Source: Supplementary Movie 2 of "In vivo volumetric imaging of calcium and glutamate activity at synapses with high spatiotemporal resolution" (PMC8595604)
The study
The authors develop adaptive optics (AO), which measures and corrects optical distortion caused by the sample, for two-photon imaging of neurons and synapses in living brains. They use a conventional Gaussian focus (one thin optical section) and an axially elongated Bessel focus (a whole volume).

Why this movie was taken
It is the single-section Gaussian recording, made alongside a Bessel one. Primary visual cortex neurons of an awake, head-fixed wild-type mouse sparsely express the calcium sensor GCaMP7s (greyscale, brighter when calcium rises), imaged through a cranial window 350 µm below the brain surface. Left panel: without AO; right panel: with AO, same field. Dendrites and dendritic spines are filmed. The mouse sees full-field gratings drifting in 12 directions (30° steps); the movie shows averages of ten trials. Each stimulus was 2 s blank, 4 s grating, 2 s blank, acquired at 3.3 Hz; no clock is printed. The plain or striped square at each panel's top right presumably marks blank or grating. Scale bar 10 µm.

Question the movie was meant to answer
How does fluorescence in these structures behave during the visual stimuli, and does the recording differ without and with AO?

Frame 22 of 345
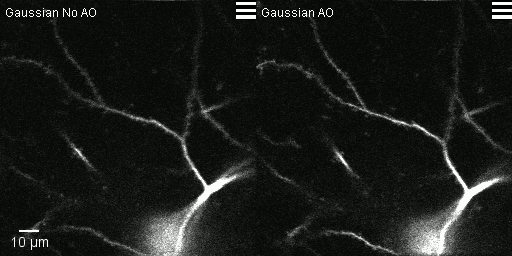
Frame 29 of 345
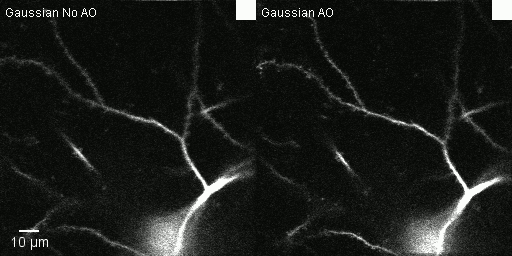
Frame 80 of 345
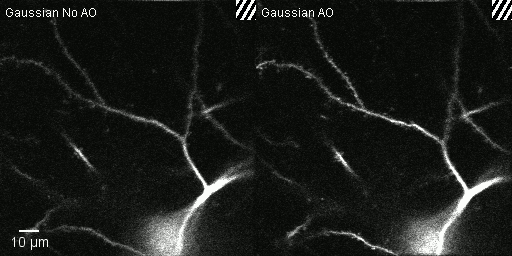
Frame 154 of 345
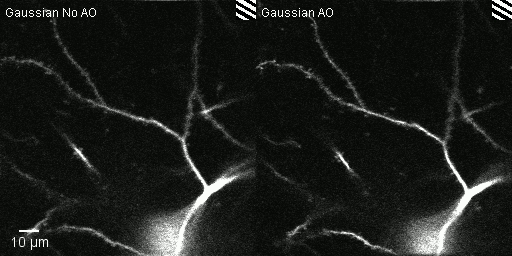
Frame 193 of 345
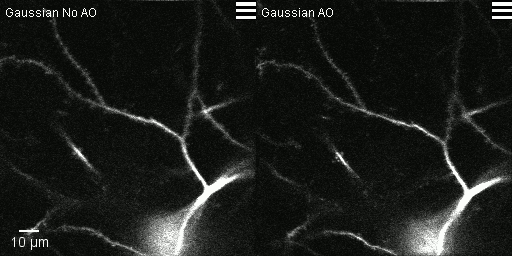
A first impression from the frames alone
Paired beads follow a different stimulus schedule from the surrounding arbor. Two beads about 3 µm apart brighten two- to threefold late in the second direction and roughly double in the seventh, while the arbor is fading. In-plane position and dendrite width are stable, so focus drift is a weak explanation. They are probably boutons of another neuron's axon, or spines on an otherwise faint dendrite. The two effective directions are 150° apart, neither equal nor opposite. That suggests either broad or irregular tuning, or events locked to something other than direction. The late timing in the second direction could also be a response to grating offset if the marker stays striped into the trailing blank.

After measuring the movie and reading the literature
Two beads prefer a different grating orientation
Two tiny beads beside a filmed nerve cell brighten for gratings near one orientation while the cell's own branches prefer another, which is ordinary orientation tuning, probably of contact sites on a fibre from a different neuron.

The missing tests come first. Only trial averages exist, so nobody can say here how many trials carried the response, and without a z-stack the parent cell cannot be traced. The one structural test I could run, for a thread joining the beads to a distant matching punctum, did not support it.

What is seen: two of two beads, 3.4 µm apart in one field of one mouse, rise to 2.5 and 2.2 times their blank level at 30° and more weakly at 180°, against a flat local ring. Image shifts stay within 0.15 px, sharpness hardly changes, and three of three neighbouring puncta do not follow. The first reader's observation stands.

The reading as an odd stimulus schedule does not. Once 144 distinct images are separated from repeats, the beads show two graded lobes, around 0-60° and 180-240°. That is ordinary orientation tuning, preferred about 25-30° (gOSI 0.51 and 0.68, shuffle p 0.002-0.003). The "150°" gap arises because the strongest sample in each of two opposite lobes happened to differ. Without AO, both bead positions follow the AO time course (rank p 0.001 or less); the tuning curve repeats well for A (r = 0.90) but only marginally for B (0.52). The arbor prefers about 99° in the AO panel, although borderline on its own (p = 0.058); the paper's D1 and S1 agree.

What the beads are is inferred. An unguided off-arbor search found two further puncta with the same time course beyond 200 direction shuffles, one of which recurs without AO. The other lies far off the line, and the no-AO search alone found none (p = 0.165), so this shows similarly tuned neurites in the field rather than one traced axon. The faint branch next to the beads follows the arbor, not the beads. An axon of another labelled neuron is my best account, about 75%; off-preference spines on that branch remain at about 18%.

A grating-offset response is unlikely but open. Beads lag the arbor by one or two images, and Methods and the Fig. 4g scale bar disagree about timing. The Bessel movie is too noisy to decide.

The source paper plots dendrite and spine tuning only. Orientation-tuned boutons in mouse V1 are already described in PMC8918919. What is left is an unreported, ordinary example, with a practical caution: not every punctum near a dendrite need belong to it.

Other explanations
1. Spines on the faint branch a few µm away, with off-preference input: about 18%. For: nearness; spines may differ from their dendrite. Against: no event signal from A toward the branch (-1.0) and only 1.0 from B; that branch is slightly out of focus, so this is weak evidence.
2. Irregular or non-direction events (first reader): about 4%. Against: graded flanks in two opposite lobes, repetition without AO.
3. Focus or motion artefact: about 1%.
4. One trial dominating: about 3% as a full account. Untestable here; several directions and two recordings agree.
5. Grating-offset response: about 5%. Beads rise from the second or third stripe-marked image and peak at the fifth to sixth; the arbor peaks about the fourth. Timing is unresolved: the 3:9 split fits 2 s blank against 4 s grating plus 2 s blank, while the Fig. 4g scale bar suggests about 3 Hz.
Remaining few percent: another fine process, such as a thin dendrite of another cell.

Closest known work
PMC8918919 (opened by keyword): nearest. Orientation tuning of LPN and LGN axonal boutons in mouse V1, 12 directions, ring-corrected traces, gOSI. Same: orientation-selective boutons in V1. Differs: identified thalamic axons, light anaesthesia, large populations; here two beads of unknown parent cell, awake. Nothing of principle is left as new; only this unreported example.
PMC5792425 (opened by keyword): L2/3 axonal bouton sizes in mouse V1 with GFP; GCaMP5 used for cell activity, not bouton tuning.
PMC8595604 (source, opened): spine and dendrite tuning in this field, not these beads.
Abstract or opening only, not opened: PMC13476559 (dLGN bouton tuning), PMC3779894 (V1 projection neurons), PMC8572142 (thalamic axons in V1).

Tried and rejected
My earlier claim of a thin thread from A to C: seen by eye in a check, but not supported by the line test; withdrawn as evidence. The weak spots at (412,191) and (399,195) do not exceed the null for bead-like tuning (AO r = 0.49 and 0.44; 95th percentile 0.53), and (399,195) has no-AO r = -0.02 with the bead template, although its no-AO time course ranks at p = 0.0025; (412,191) ranks p = 0.12.
Marker detection in a check failed and was replaced in a check. Bessel template map: no hit at the bead site; strongest hits lie near the soma and other bright structures. No-AO arbor tuning is not significant (gOSI 0.17, p = 0.90), and AO arbor gOSI is only borderline (0.42, p = 0.058), so the arbor contrast leans on Fig. 4g. Random-spot maximum at (428,183) in a check is bead B itself. The within-direction A-B correlation (0.52) is inflated by the shared stimulus time course and was not used.

